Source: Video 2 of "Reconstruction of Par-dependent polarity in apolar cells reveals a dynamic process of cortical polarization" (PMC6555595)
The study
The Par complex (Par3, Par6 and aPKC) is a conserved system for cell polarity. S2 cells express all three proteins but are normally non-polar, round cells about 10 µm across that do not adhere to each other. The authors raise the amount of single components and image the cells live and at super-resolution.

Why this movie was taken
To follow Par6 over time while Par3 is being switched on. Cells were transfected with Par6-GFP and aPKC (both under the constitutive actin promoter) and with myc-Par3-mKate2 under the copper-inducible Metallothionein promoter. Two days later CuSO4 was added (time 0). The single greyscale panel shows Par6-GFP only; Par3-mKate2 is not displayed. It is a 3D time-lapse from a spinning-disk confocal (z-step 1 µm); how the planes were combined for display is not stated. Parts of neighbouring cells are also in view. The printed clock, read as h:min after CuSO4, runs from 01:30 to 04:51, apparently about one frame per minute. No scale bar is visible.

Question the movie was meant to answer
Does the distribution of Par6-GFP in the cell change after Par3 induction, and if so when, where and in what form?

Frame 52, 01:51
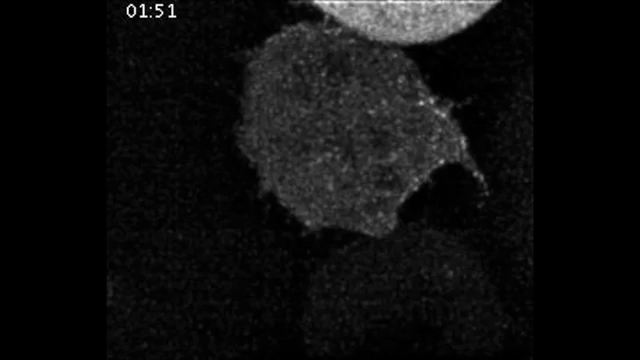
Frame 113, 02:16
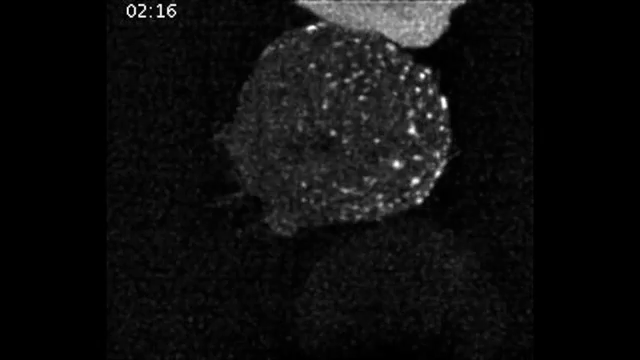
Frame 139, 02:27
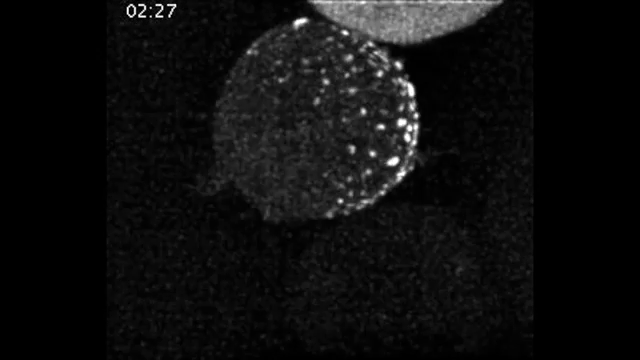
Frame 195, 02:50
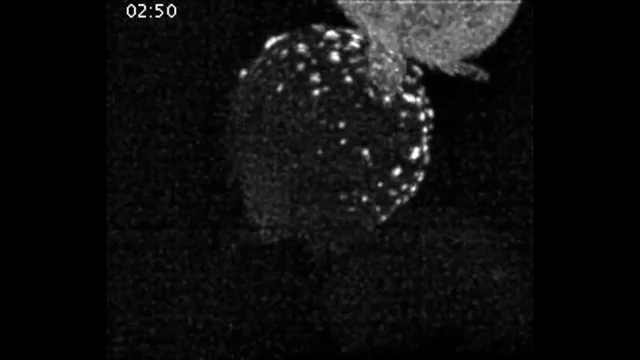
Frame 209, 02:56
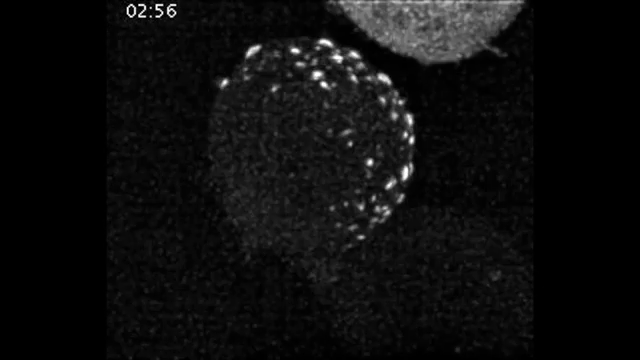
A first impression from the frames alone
Protrusive activity appears to switch sides as the Par6 domain forms. Seen: at 01:35-02:04 the most conspicuous protrusions rise from the flank where the first Par6 clusters appear, with smaller ruffles elsewhere. From about 02:10 that flank becomes smooth and curved, and most protrusions and corners arise from the opposite, cluster-poor end (02:16, 02:32, 03:03-03:13, 03:24-03:30). Established: Par6-aPKC can regulate actomyosin and Rho-family GTPases in other cells. Inference: the Par6 domain may be functional, quieting protrusion locally or biasing it to the far side, so a normally apolar cell may gain a mechanical axis as well as a molecular one. Alternatively, the protrusive site could be the cue that positions the domain and then be silenced by it. The notes record the separate protrusions but not this reversal.

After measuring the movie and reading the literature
Cell surface calms where Par6 clusters gather
In one filmed fly cell, the side that first sent out most finger-like protrusions became covered with Par6 clusters and went largely smooth, while the cluster-free side kept protruding; the authors already note that protrusions form where clusters are absent, and whether the clusters cause the calm was not tested.

What cannot be tested comes first. Whether Par6 clusters cause a quiet surface needs many cells filmed through onset with a membrane or actin marker, and a perturbation. The files offer one such cell, marked only by Par6.

In that cell the first reader's description holds. Before and during the appearance of Par6 dots, 01:35-02:09, the right flank carried a protrusion in 35 of 35 distinct images; from 02:10 to 03:27 it did so in 8 of 78. The left had them in 23 of 35 and then 68 of 78. So the large change is a loss on the right; the left was already active and gained modestly. The order of sides holds at four thresholds. Right-rim Par6 climbed from about 0.4 to several times cytosol above baseline meanwhile.

Fading is the obvious artefact. Early protrusions dimmed to later signal were still recovered at 16-23% occupancy, against 0.5-3.4% found, with sensitivity roughly halved. It does not explain the loss. The silence is incomplete: a fine spike returns on the Par6 side around 02:21-02:35, and late correlations between Par6 and protrusion are weak.

The authors already wrote, for this video, that Par assembly appears to stabilise the membrane because filopodia form where islands are absent. Fixed Video 4 agrees. Several images do not: Video 3 shows large sheets beyond a bright Par6 rim, possibly through projection; the polarising cell of Fig 5A keeps a protrusion on the same flank as clusters gather nearby; and in the Par3-S980A cell of Fig 13B the Par-rich pole itself bulges. Local quieting remains my best explanation at about 0.4, with coincidence and recovery from stretch close behind.

Left as new is the time order: the future Par6 flank was first the more protrusive of the two measured sides. Fig 5C starts at 2:05, too late to show most of it. A cueing role is poorly supported, since early protrusion peaked at 9-24 degrees while the domain spans about -130 to +60, and the site near 120 degrees gained no clusters.

Elsewhere the sign can be opposite: filopodia collect on the Par3/Par6 side of the worm zygote, and neuroblasts form apical protrusions (abstract). The main statement is in print; the remainder is a lead from one cell.

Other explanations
1. Coincidence of wandering protrusive patches (about 0.3). For: a single switch; patches move on left and bottom; Fig 5A cell shows no switch. Against: right stays nearly quiet for 78 min; 2 of 113 time shifts match, a weak test with one transition.
2. Recovery from contact or stretch (about 0.15). For: the right side is drawn into a point with a tether at 01:46-02:04, then rounds up. Against: nothing measured; untested.
3. Protrusive flank is the cue that places the domain (about 0.1). For: protrusion there from 01:35, dots from about 01:45-01:58. Against: early peak 9-24 deg, later domain about -130 to +60 deg; the 120 deg site gained no domain; authors favour an internal cue. The cue claim and local quieting are not mutually exclusive.
4. Fading hides right-side protrusions (about 0.05). Against: injection test; left protrusions seen at the same cytosol level.
5. Rotation of the cell: not favoured after 02:05, rim tracks drift only modestly (judged by eye); before that there are few landmarks.

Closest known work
Nearest, opened: PMC6555595 (source), same movie, same late relation and stabilisation idea. Left as new: only the time order in one cell, i.e. protrusions on the future Par6 flank first, then lost there.
PMC6679585 (opened, passages): worm zygote filopodia accumulate in the anterior, the Par3/Par6/aPKC side; polarised protrusions, opposite sign.
PMC10765089 (opened, early passages only): clustering Par subunits in unpolarised mammalian cells gives cytoskeleton asymmetry in mitosis; no protrusion silencing in the parts read.
PMC10331462 (abstract only): SCAR/Arp2/3 protrusions on the apical cortex of mitotic neuroblasts; opposite sign.
PMC4895443 (abstract only): aPKC-Lgl antagonism controls microridge length; same proteins, different structure.

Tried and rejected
Free circle fit at 50% threshold failed after about 03:30; measurement limited to 01:30-03:28. Ring-excess intensity rejected (unequal backgrounds). Deviation from the circle replaced by deviation from local median because the cell is triangular near 01:50; with the circle reference the right/left order is the same. Frame-to-frame edge steps did not separate the sides with the circle reference, and only partly with the local median (right 1.2-4.3, left 3.6-6.1 px after 02:10). Video 3 protrusion mapping not attempted numerically because of projection, contrast steps and a touching neighbour.

